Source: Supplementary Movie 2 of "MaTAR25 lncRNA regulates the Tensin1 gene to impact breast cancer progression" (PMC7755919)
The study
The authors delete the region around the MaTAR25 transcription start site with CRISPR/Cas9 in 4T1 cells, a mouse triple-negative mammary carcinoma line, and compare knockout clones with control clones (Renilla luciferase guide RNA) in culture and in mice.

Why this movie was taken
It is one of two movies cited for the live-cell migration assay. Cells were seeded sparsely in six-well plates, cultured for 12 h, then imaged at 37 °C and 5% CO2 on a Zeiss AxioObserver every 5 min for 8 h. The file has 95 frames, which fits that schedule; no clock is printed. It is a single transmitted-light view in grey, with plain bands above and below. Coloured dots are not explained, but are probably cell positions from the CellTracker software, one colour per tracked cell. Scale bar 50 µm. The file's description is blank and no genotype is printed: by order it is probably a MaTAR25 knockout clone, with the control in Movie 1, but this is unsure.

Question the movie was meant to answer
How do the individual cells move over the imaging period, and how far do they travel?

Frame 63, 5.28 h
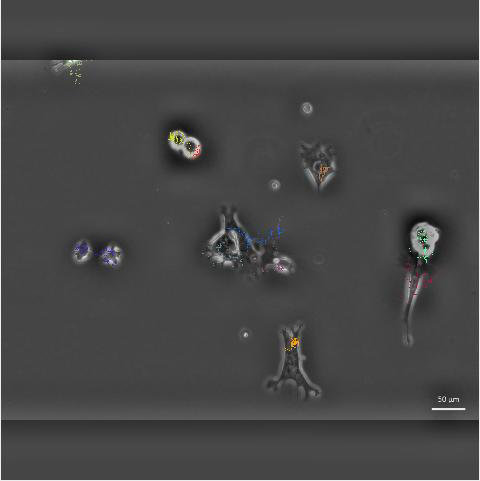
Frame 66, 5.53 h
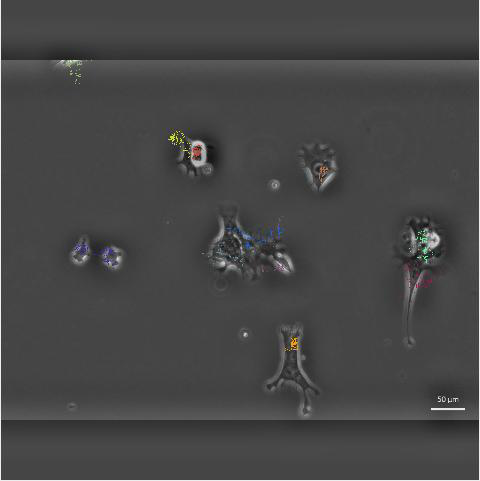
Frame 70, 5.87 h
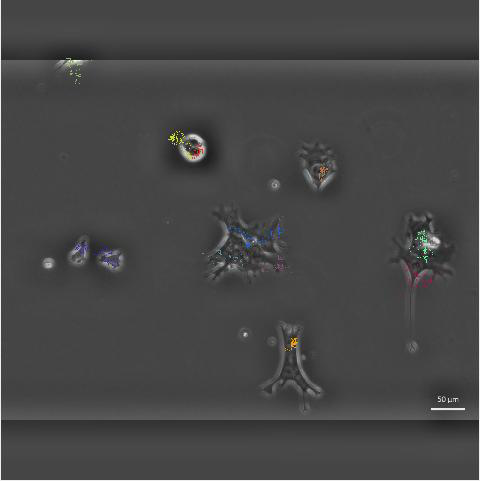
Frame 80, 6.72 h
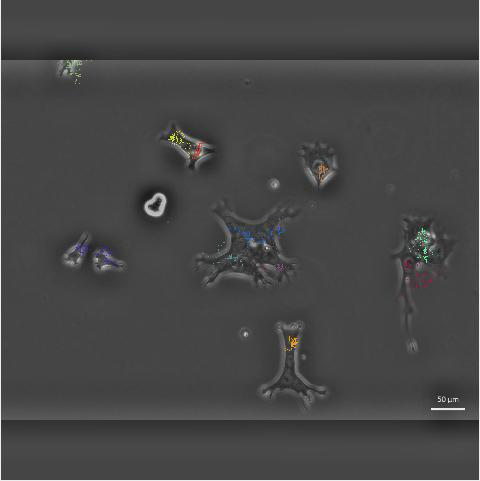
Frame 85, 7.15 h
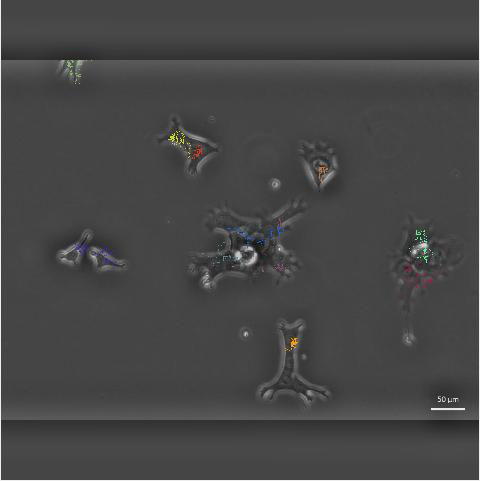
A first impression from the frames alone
Two linked cells collapse to spheres, then to one larger body, and respread as a shape with no clear waist: possible cell-in-cell event, fusion or reversed separation. Seen: the pair has a narrow neck at 4.1-5.1 h and is two touching spheres at 5.28 h. At 5.45 h one sphere sits beside or on a flattened partner. At 5.87 h there is one haloed body. At 6.13-6.55 h a thick round mass lies inside the outline of a flattened cell, and by 7.15 h there is one continuous three-cornered shape. Rough reading by eye, halo included: the 5.28 h spheres are each about 28 µm wide and the 5.87 h body about 37-40 µm. That gives roughly the volume of both spheres together, which argues that neither cell had left. Known from other work: loss of matrix grip with high contractility favours entosis in epithelial tumour cells, and sisters joined by a bridge can re-merge. Inference: one cell may be on top of or inside the other, or the two may have become a binucleate cell. Simple stacking followed by respreading remains the dull explanation, and the dots hide the contact zone.

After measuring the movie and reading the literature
Linked pair piles up; one probably divided
Two touching cancer cells that seem to merge are better explained as a pile-up of attached cells that then spread out again, probably just after one of them divided, but there is no DNA or membrane label to prove it.

What cannot be tested comes first. The movie is one unlabelled plane, and tracking dots cover the contact between the two cells. Nuclei, membranes and the final number of cells cannot be read. A width profile for a cleavage furrow was uninformative at frames 66-67, and it found no clear waist in the comparison ovals either.

What is seen is one event in one pair. Two attached cells become touching spheres at frame 63; one flattens by 64 and the other stays round until 65. The first reader, working from sampled frames, missed the key step: the sphere stretches to a straight-sided oval at 66, shows two blebbing lobes at 67 and spreads at 68-69. Its aspect ratio rises from 1.03 to 1.55. Two comparison cells rise from 1.07 to 1.57 and from 1.11 to 1.41; by eye, 3 of 3 take this course. I infer that this cell divided, at about 75%. The caution is that the comparison divisions are also called by shape, and a detached floating cell looks lobed at frame 44.

At frame 70 the group contracts to one haloed body of about 43 x 37 um. Its volume is compatible with both starting cells together, though the method is good only to about 1.6-fold. A bright ridge divides it into two dark parts, and two contours appear at 71 and 76-77. By 81 all is flat. This fits a pile of attached cells. The continuous final outline is not new, since the pair looked continuous in frames 5-49. The figure-eight of frame 68 is a passing floater.

In Movie 1, probably control, one linked pair rounds, becomes three and then about four bodies, and respreads. Pairs rounding and dividing together therefore need no knockout. Against a complete match, no clump there looks like frame 70, and a ring-in-ring look lasts about 5 frames there against about 10 here.

Cell-in-cell entry is possible but unsupported. It is known to follow mitosis in other epithelial cells, and failed cytokinesis is known in mammary tumour spheroids. The source paper plots migration, shows a still of this field and shows actin and adhesion changes, but the passages read do not mention this event. Cause and any link to MaTAR25 are untested. I score it as ordinary.

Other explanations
1) Stacking and respreading without any division (about 15%). For: the yellow cell's rounding and recovery; lobed shape without proven division in the floating cell at 44. Against: the oval-to-lobes-to-spreading order at 65-69.
2) Cell-in-cell entry, including mitotic entosis (about 6%). For: ring and crescent at 71-80, about twice as long as the Movie 1 look; mitosis can drive it. Against: it flattens by 81 and no inner ring or vacuole is seen afterwards in uncovered areas. The negative is weak under the dots; no known cell-in-cell case is available here as a positive control.
3) Fusion, or reversed separation to a binucleate cell (about 4%). For: one continuous outline at the end. Against: it was continuous before too; frame 70 is divided by a ridge. Nuclei are hidden, so not excluded.
4) Splice or drift: rejected.
Figures for 1 fall inside the 90% pile-up claim.

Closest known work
PMC5505699 (opened in passages), the nearest for the first reader's idea: dividing cells or daughters enter adherent neighbours in Cdc42-depleted 16HBE and some cancer lines. Same: rounding beside an attached neighbour. Different: internal cells shown with membrane and DNA labels there, none here.
PMC5438690 (opened in passages): cytokinesis failure with return to one round cell in spheroids, including mouse mammary TSA/pc. Same: two bodies return to one outline. Different: 3D, labelled nuclei; here the lobes had begun to spread.
PMC9822260 (opened in passages): correlated division timing among related cells; kinship unknown here.
PMC7614879 and PMC10165398 (listing text only): rounding and respreading at mitosis; rounding on partial loss of adhesion.
One search for 4T1 cell-in-cell or fusion gave no live-imaging paper.
Left as new: nothing beyond one unlabelled example of ordinary rounding, probable division and pile-up in 4T1.

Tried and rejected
Dot removal by inpainting and by neighbour filling: patches, so no nucleus or boundary was read there. Circle fitting: locked on to the wrong radius for frame 65 and purple. Thresholded halo areas: broken by dots. Automatic waist: 0.0 readings. Width profiles: mostly missing at red 66-67, and no clear waist in magenta 56 or 58 or orange 28-30 either, so the measure also failed to find a cleft in ovals I call dividing; a null for the red cell means nothing. The a check profiles for red 65 were contaminated by the neighbour. Edge fit for Movie 1 frame 9 gave no result. My earlier wording 'slight waist, two dark centres' at frame 66 is withdrawn: the sides are straight and the centre is under dots. My earlier 85% for division is lowered.

